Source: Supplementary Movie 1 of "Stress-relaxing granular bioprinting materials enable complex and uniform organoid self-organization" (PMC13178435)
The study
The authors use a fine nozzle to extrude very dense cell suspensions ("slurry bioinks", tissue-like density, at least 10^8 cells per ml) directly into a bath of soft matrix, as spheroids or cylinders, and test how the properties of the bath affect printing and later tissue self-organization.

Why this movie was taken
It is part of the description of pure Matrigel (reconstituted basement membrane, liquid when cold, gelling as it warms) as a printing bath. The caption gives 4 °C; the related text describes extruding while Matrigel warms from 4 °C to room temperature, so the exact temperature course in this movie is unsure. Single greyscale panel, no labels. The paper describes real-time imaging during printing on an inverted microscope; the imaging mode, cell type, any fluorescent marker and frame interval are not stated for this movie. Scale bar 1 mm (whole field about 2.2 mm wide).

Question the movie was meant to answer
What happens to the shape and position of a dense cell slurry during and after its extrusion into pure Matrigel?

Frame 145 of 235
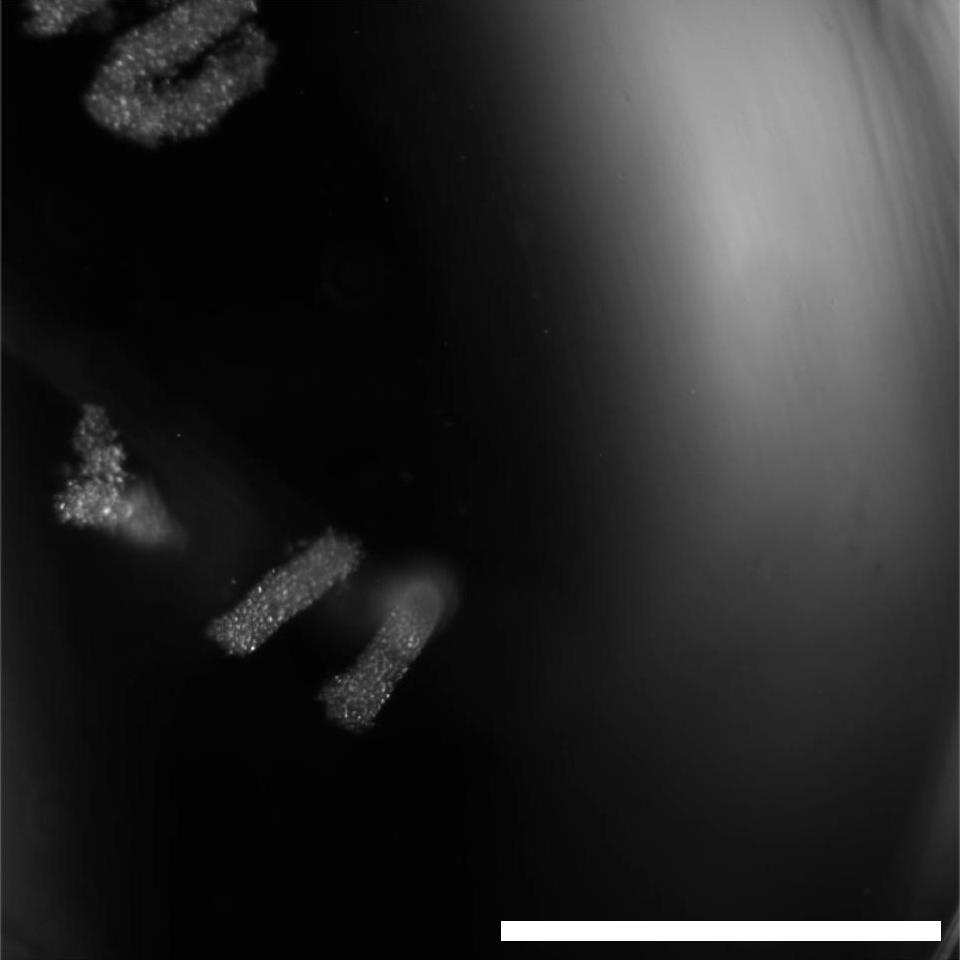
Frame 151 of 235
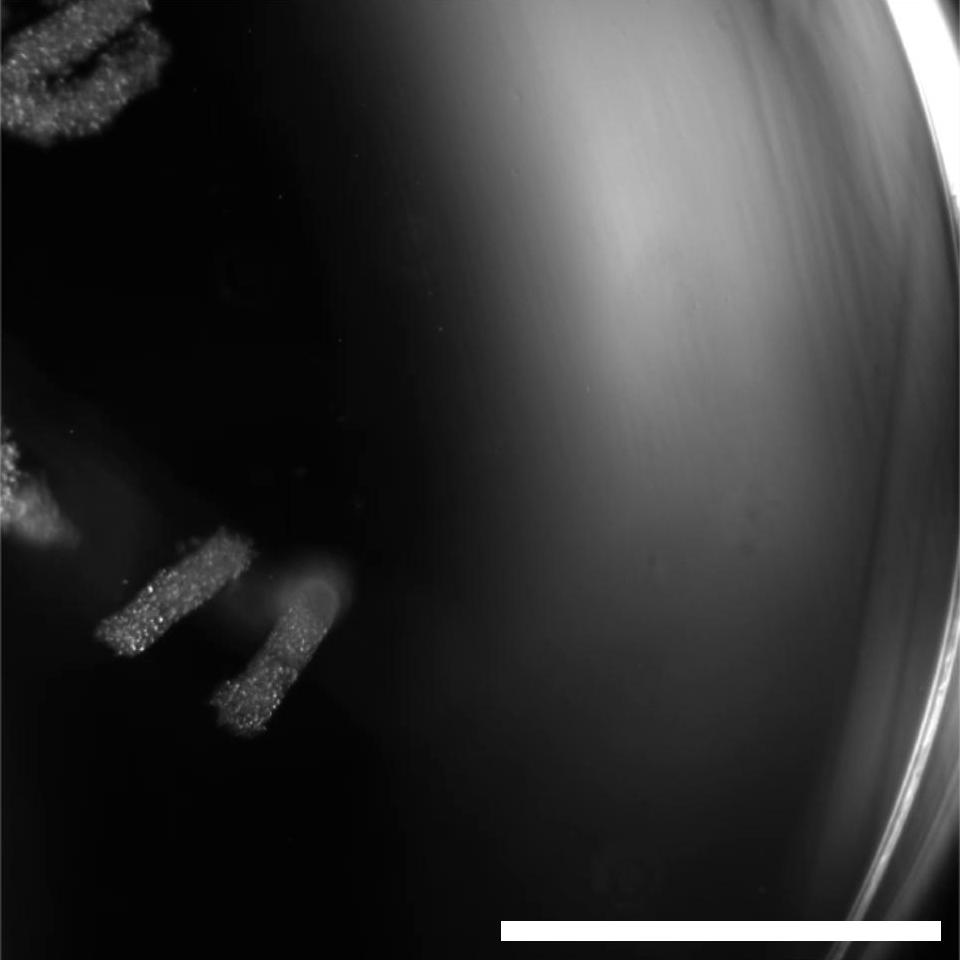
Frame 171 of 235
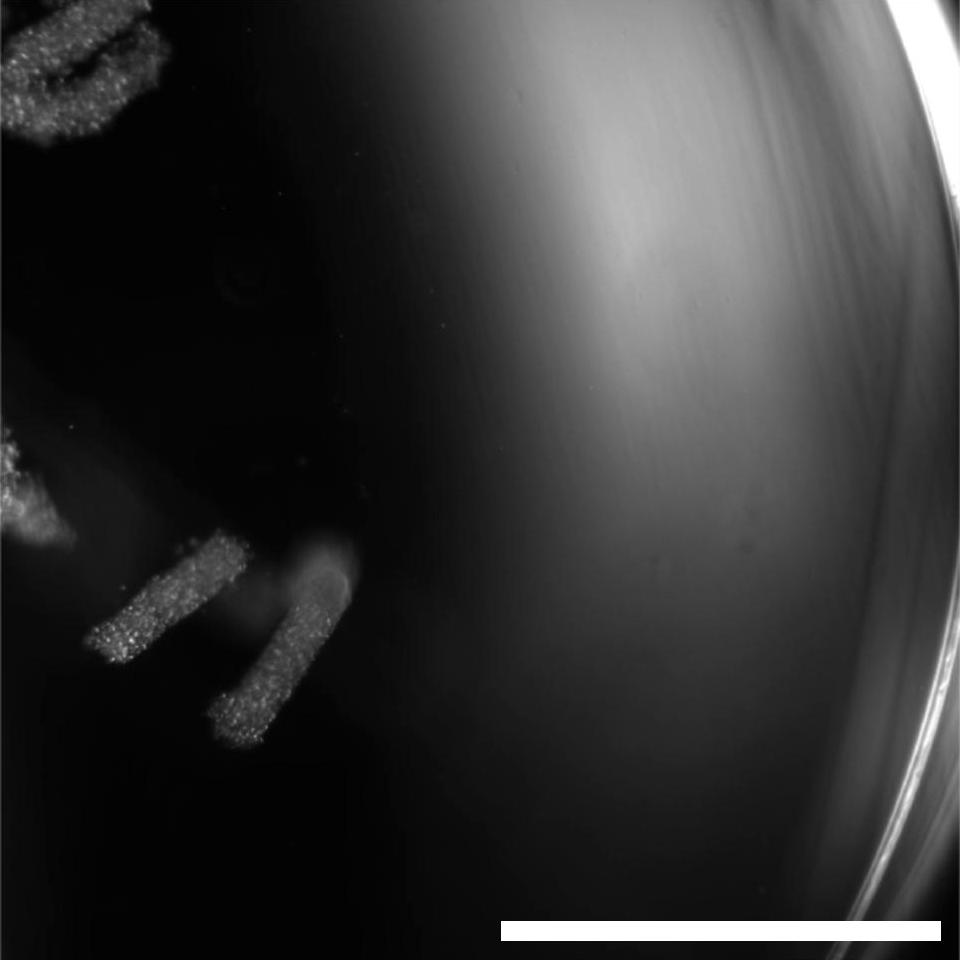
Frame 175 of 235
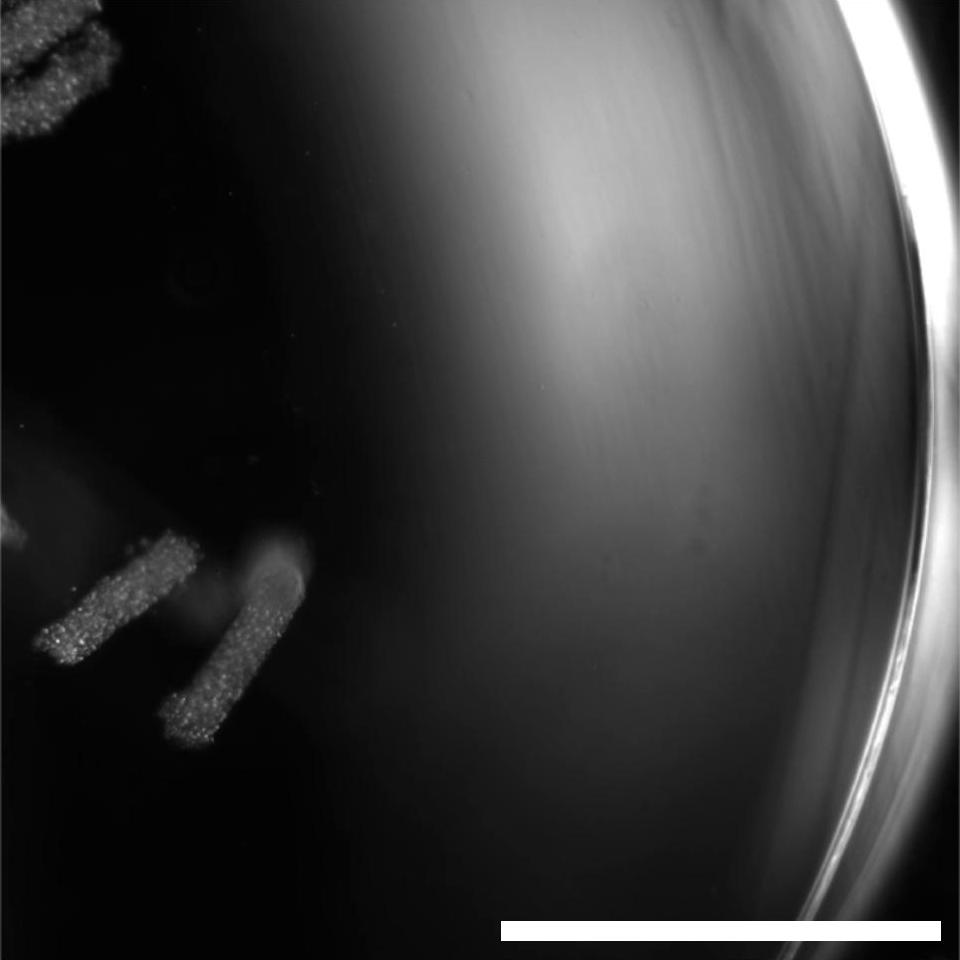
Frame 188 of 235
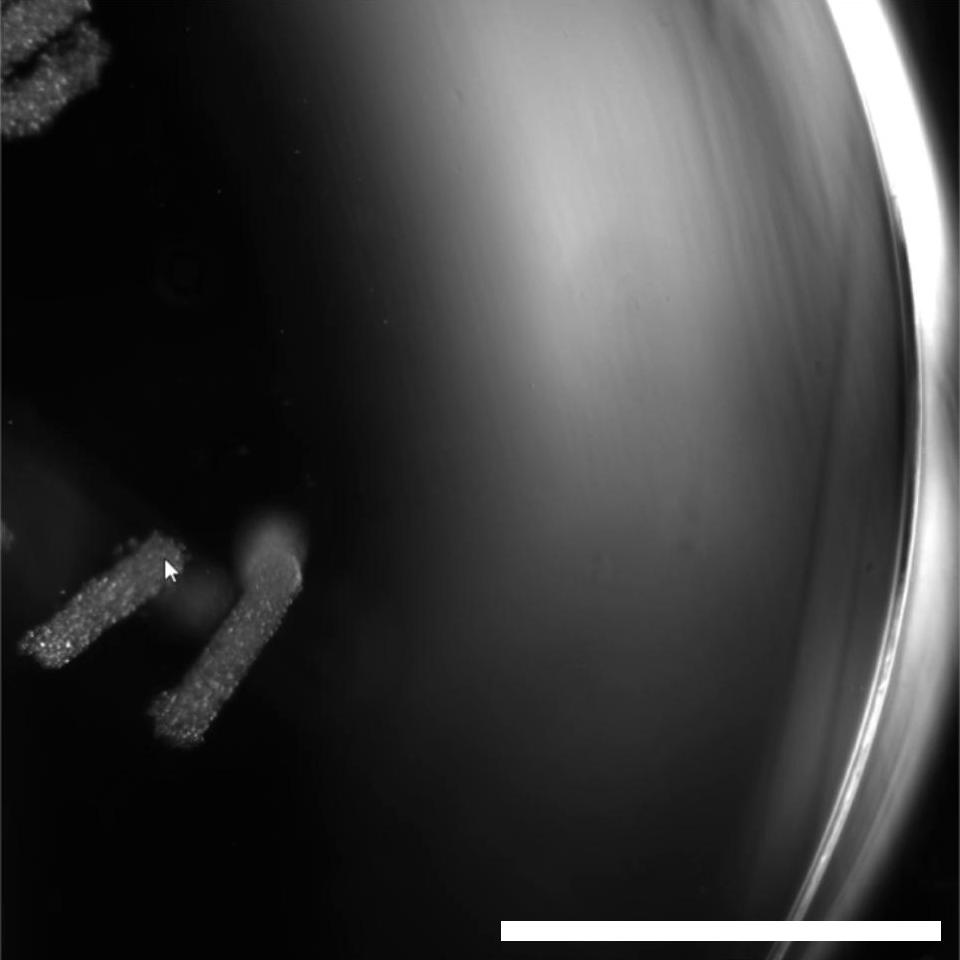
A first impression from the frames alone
The lean of the strand seems to speed up over time, making it a possible built-in gauge of Matrigel gelation. Seen, from measurements in the notes: the outward movement of the blurred upper end is about 45 µm over 20 frames (151-171), about 40 µm over 13 (175-188), about 140 µm over 30 (197-227), and about 15 µm over 3 (227-230). This is roughly 2, 3, 5 and 5 µm per frame. Established: in a viscous fluid a dense leaning rod has a toppling torque that rises as it leaves the vertical, whereas a gelling matrix should slow and stop it. Inference: the projected speed rises as for toppling in a fluid, with no sign of stiffening. One printed strand could therefore bound the bath's yield stress and report the onset of gelation where organoids are made. The measured point may have changed from head to tip, and frame spacing may be uneven.

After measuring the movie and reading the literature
Printed cell strand settles in still-liquid Matrigel
In this one movie the free end of one printed cell strand does speed up before levelling off, partly as its lower end stops sliding, but nothing in the movie sets, so whether such a strand can report gelation remains untested.

What cannot be tested comes first. The movie has no timestamps, depth, temperature or gelation event, so it cannot calibrate a gelation gauge, and the cause of the motion is inferred.

The first reader saw a freshly printed strand of cells lean over in pure Matrigel with its end moving ever faster. The speed-up is real in projection, in 1 of the 2 strands that could be followed. It runs from 1.5-2.9 µm per frame at 152-161, depending on how the blurred edge is drawn, to about 3.8 at 178-187 and about 4.5 from 198. It then levels off. Frames do not repeat in still windows; speck drift gives only a weak check on frame spacing.

The other end matters too. The foot of this strand slid the opposite way and stopped at about 165-170. During that time the tip rose to about 2.9 µm per frame while the tip-to-foot separation rate fell to 3.1-3.5, so the early rise can be put down to motion passing from two ends to one. The later and larger rise, from 2.9 to about 4.5, cannot: the foot had nearly stopped. By then the strand was hinged, its lower limb still and its upper limb leaning at another azimuth and coming into focus. Lean or descent of that upper limb is the likeliest source. Floor contact is inferred.

The other strand does not repeat the pattern. Its foot was nearly still early, with no clear tip speed-up, and slid later while the strand lay in focus. I therefore make no general claim about strands.

A toppling-rod fit and a broken line describe the tip about equally well (rms 1.9 and 1.5 µm), and the break falls at a stage move. The late plateau fits toppling past about 45°, steady settling, or early thickening. What survives is that the bath was still yielding: the limb moved 4-5 µm per frame up to frame 230. That part of the first reader's inference holds; the gauge is untested.

The paper already says that Matrigel is initially too liquid and filaments settle. Fig. 1b shows the timed passage from settling to support to ejection, and Extended Data Fig. 2a gives moduli against temperature. Movies 2 and 4 use MAGIC matrix and cannot test repetition; one 7-frame control in Movie 2 showed 0.55 px or less. This is ordinary settling, already reported, with kinematic detail from one strand.

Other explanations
1. Rigid rod toppling in a viscous bath (first reader). For: a four-parameter fit follows the tip with rms 1.9 µm, length 438 µm, start angle 15°; acceleration continues after the foot stops. Against: hinge, and no fixed pivot before about 167. A broken line fits similarly (rms 1.5), so the fits do not decide. As a simple one-piece rod: 0.15; toppling of the upper limb as one contribution: 0.55.
2. Gelation beginning late, seen as the plateau after 198. For: the speed levels off, with slight negative vertical acceleration. Against: toppling seen from below also flattens near 45°, steady settling is flat, and the limb still moves 4-5 µm/frame at 230. 0.07.
3. Defocus shifts the apparent edge. Real at 152-161 (1.5-2.9 by threshold); later windows largely agree. Sole cause: 0.07.
4. Stage moves or uneven intervals. Moving frames (146-151, 172-177, 188-197) were left out of window speeds, but the large rise spans two such gaps. Sole cause: 0.07.
5. Whole-bath flow. Distant specks move about 0.1-0.15 px/frame, the tip about 1.9. 0.03.

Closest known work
Nearest: PMC13178435 (the source, opened): same settling in liquid Matrigel and a timed series of printed shapes through gelation. Left as new here: only a kinematic description of one strand (foot arrest, hinge, levelling tip speed).
PMC8233772 (opened, passages): temperature rheometry of pure Matrigel, crossover near 6 °C; bulk rheometer, Matrigel as ink.
PMC12516477 (opened, passages): agarose fluid-gel bath for spheroid inks; no settling-strand gauge in the passages seen.
PMC12027382 (opened, passages): Matrigel-containing ink for cerebral organoids; no settling data in the passages seen.
PMC9823111, PMC9785235 (not opened; abstracts): settling of solid bodies in complex or stratified fluids.
PMC6517517 (not opened; abstract): particle-tracking microrheology during gelation.

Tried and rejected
My own first reading, that foot arrest explains most of the speed-up, was narrowed: the tip gains about 1.6 µm/frame after the foot had nearly stopped, and strand 1 shows the reverse order of foot motion.
Small-patch foot tracking jumped to the scale bar across stage moves; replaced by a larger template, scale bar excluded.
Elliptical mask measurements of strand 1 were spoiled by nozzle light at 75-119; axis profiles used elsewhere.
Low-threshold tips in 134-145 were spoiled by a neighbouring strand.
Exponential growth: rms 3.5 µm; single line 7.0; quadratic 3.2. Fits use vertical displacement only across stage moves, so their ranking is tentative.
Texture matching in the moving upper limb was inconsistent; not used.
Blob brightness was spoiled by the mouse cursor at 198; not used.
Speck drift direction differs in 75-89, so specks are a weak clock.
Viscosity not fitted: no time, density or z.

